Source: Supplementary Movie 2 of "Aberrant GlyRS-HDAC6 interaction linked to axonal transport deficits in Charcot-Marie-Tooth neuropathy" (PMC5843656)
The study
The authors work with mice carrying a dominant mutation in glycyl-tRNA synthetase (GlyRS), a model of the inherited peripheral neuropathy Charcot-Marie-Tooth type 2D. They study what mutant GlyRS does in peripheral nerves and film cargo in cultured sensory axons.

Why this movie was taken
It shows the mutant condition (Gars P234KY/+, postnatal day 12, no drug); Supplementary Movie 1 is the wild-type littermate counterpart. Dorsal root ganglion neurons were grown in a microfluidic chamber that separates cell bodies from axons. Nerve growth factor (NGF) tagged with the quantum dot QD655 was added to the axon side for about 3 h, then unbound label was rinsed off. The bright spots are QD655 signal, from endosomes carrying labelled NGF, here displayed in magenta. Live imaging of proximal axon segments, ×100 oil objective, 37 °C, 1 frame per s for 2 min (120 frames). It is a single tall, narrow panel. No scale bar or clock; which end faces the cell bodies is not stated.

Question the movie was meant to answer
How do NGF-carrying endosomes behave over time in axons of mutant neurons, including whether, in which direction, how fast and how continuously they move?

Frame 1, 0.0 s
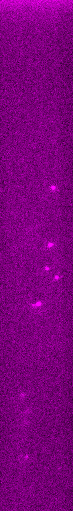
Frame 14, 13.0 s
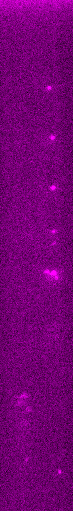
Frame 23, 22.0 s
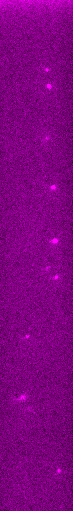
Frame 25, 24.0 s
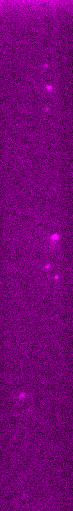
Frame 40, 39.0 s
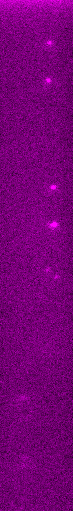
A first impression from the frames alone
Different endosomes stop at the same few places, separated by stretches where nothing is held. In the frames, several successive cargoes pause in the same narrow zones. In the front region the follower stalls at about 32-42 s, the bright runner stops at 100-102 s, and two endosomes sit there at 115 s. Behind the brightest endosome, dim cargo flickers at one level at 6-13, 34 and 56 s, and another mover pauses there at 68 s on a slightly different lateral line. Cargo also gathers at the fixed endosome at 79-87 s. The stretch between the fixed endosome and the front pause zone is crossed only by moving cargo in the frames shown, and the stretch ahead of the rear dim group also holds no lasting cargo. The notes favour cargo-by-cargo stalling. Repeated stops by different cargo suggest a second layer set by place, such as microtubule ends, stationary mitochondria, axon crossings, or patches of altered or less acetylated microtubule. The cause is inference. If the mutant has more of these zones, the defect may be patchy rather than uniform.

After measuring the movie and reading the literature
Moving NGF cargoes sometimes stop near earlier stops
In one mutant nerve-fibre movie, growth-factor-carrying vesicles paused near one another at two or three places, but the overlap is not reliably more than chance and other vesicles passed the same kinds of place without stopping.

NGF cargoes in this mutant axon run mostly one way, stopping and starting. The first reader proposed that different cargoes stop at the same few places, with nothing held in between.

The claim's own test did not support it firmly. I placed each mover's stops at random along its own path. With one visit per mover per site (18 visits, 9 movers), 7-11 pairs of different movers stopped close together against 3.6-7.1 expected, p 0.07-0.12; without simultaneous neighbours, p 0.18-0.24. A naive list gave p 0.03-0.05, but it counted fragments of one stop. The test finds a strong planted effect only 64% of the time, so this is a hint, neither shown nor excluded.

What is seen: 4 of 5 cargoes crossing a 4 um front zone slow or stop there, three of them in one 13-42 s episode and one at 99-103 s. Two of three cargoes halt at the fixed endosome. Near the dim site one cargo stops, one stops for about 2 frames, one halts just ahead and one passes. Against this, 0 of 4 pause at another resident spot and 0 of 2 at the brightest endosome.

Parts of the first reading fail. At 115 s one front spot is in transit and the other is probably the old leader. Much of the dim flicker is one blinking object. The supposedly empty stretch has pauses or loitering by three movers near its rear end, and its middle is no emptier than chance.

Two other movies tested gave no shared stops, but less than one pair was expected in each. Untracked spots in the wild-type Tub A movie also linger together, so shared stops cannot be called a mutant feature.

My reading is ordinary stop-and-go movement with long mutant pauses, encounters and chance overlap (about 0.5). Fixed stall places or roadblocks by stationary cargo remain possible. The cause is untested: no microtubule, mitochondrial or acetylation label exists here.

The paper reports longer pauses but, in what I checked, not their positions. Its mutant kymograph appears to be this axon cut at about 60 s, so the later stops are not plotted. Repeat stopping at places is known: at microtubule ends in worms and at nodes for signalling endosomes. What would be new, a patchy mutant defect, is unsupported by this one axon.

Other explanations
1) Place-set stalling (microtubule ends, mitochondria, crossings, altered microtubule patches). For: H slows again in the front zone at 99-103 s; M and I stop near y 243. Against: p 0.07-0.24; no shared stops in Movie 5, though few were expected. Needed test, not possible here: structural labels and longer movies. About 0.25.
2) Slowing at already stationary cargo. For: I and H at the fixed endosome; D just ahead of the dim resident. Against: 0 of 4 at y 269, 0 of 2 at the brightest endosome, B passes the fixed one; near-resident visits p 0.06-0.50. About 0.2, overlapping with 1.
3) Blinking or identity artefact. Explains most of the dim site and the second 'sitter' at 115 s, not the front zone or fixed endosome.
4) More than one neurite in the panel. Objects at (x 56, y 277) and (x 59, y 471) lie off the main path; untested.

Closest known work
Nearest opened: PMC7873188 (passages). C. elegans synaptic vesicle precursors pause repeatedly at microtubule-end locations, and its authors note that a vesicle pausing where another is stalled may be stopped by that one. Same: repeat stops at places, and the same confound. Differs: worm axon, other cargo, 599 retrograde events against 18 visits here.
PMC11544082 (passages): signalling endosomes slow and pause at nodes of Ranvier in mouse nerve; place-set, but in vivo and myelinated.
PMC6823667 (review passages): cites Che et al. 2016 (cargos slow when crossing stationary organelles) and Yogev et al. 2016 (stalling at microtubule ends); neither original (PMC4695265, PMC5432135) could be opened.
PMC6333918 (passages): RNA-bearing late endosomes often pause on mitochondria.
PMC10243821 (passages): more endosome pausing in CMT2D axons in vivo; no pause-position analysis in the passages read.
PMC9008462 (passages): quantum-dot BDNF in DRG axons runs and pauses; no shared-site analysis in the passages read.
Left as new: only the possibility that QD-NGF cargoes in a Gars mutant axon share stops, and that is not established here.

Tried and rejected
Smoothed pause list: pair p 0.07-0.53 under random placement and 0.07-0.29 under circular shift; it missed the 99-103 s slowing and was replaced. Unsmoothed list: p 0.03-0.05, rejected because several fragments of one mover's stop were counted; visits were merged by hand. Largest pause-free gap 129 px against 90 expected, p 0.065, in favour of uneven stops but in the rear, not where the finding placed it. First reading of the other movies showed only the alpha channel and was redone. Tracks, merged visits and the H/I assignment at 78-92 s are my judgement.

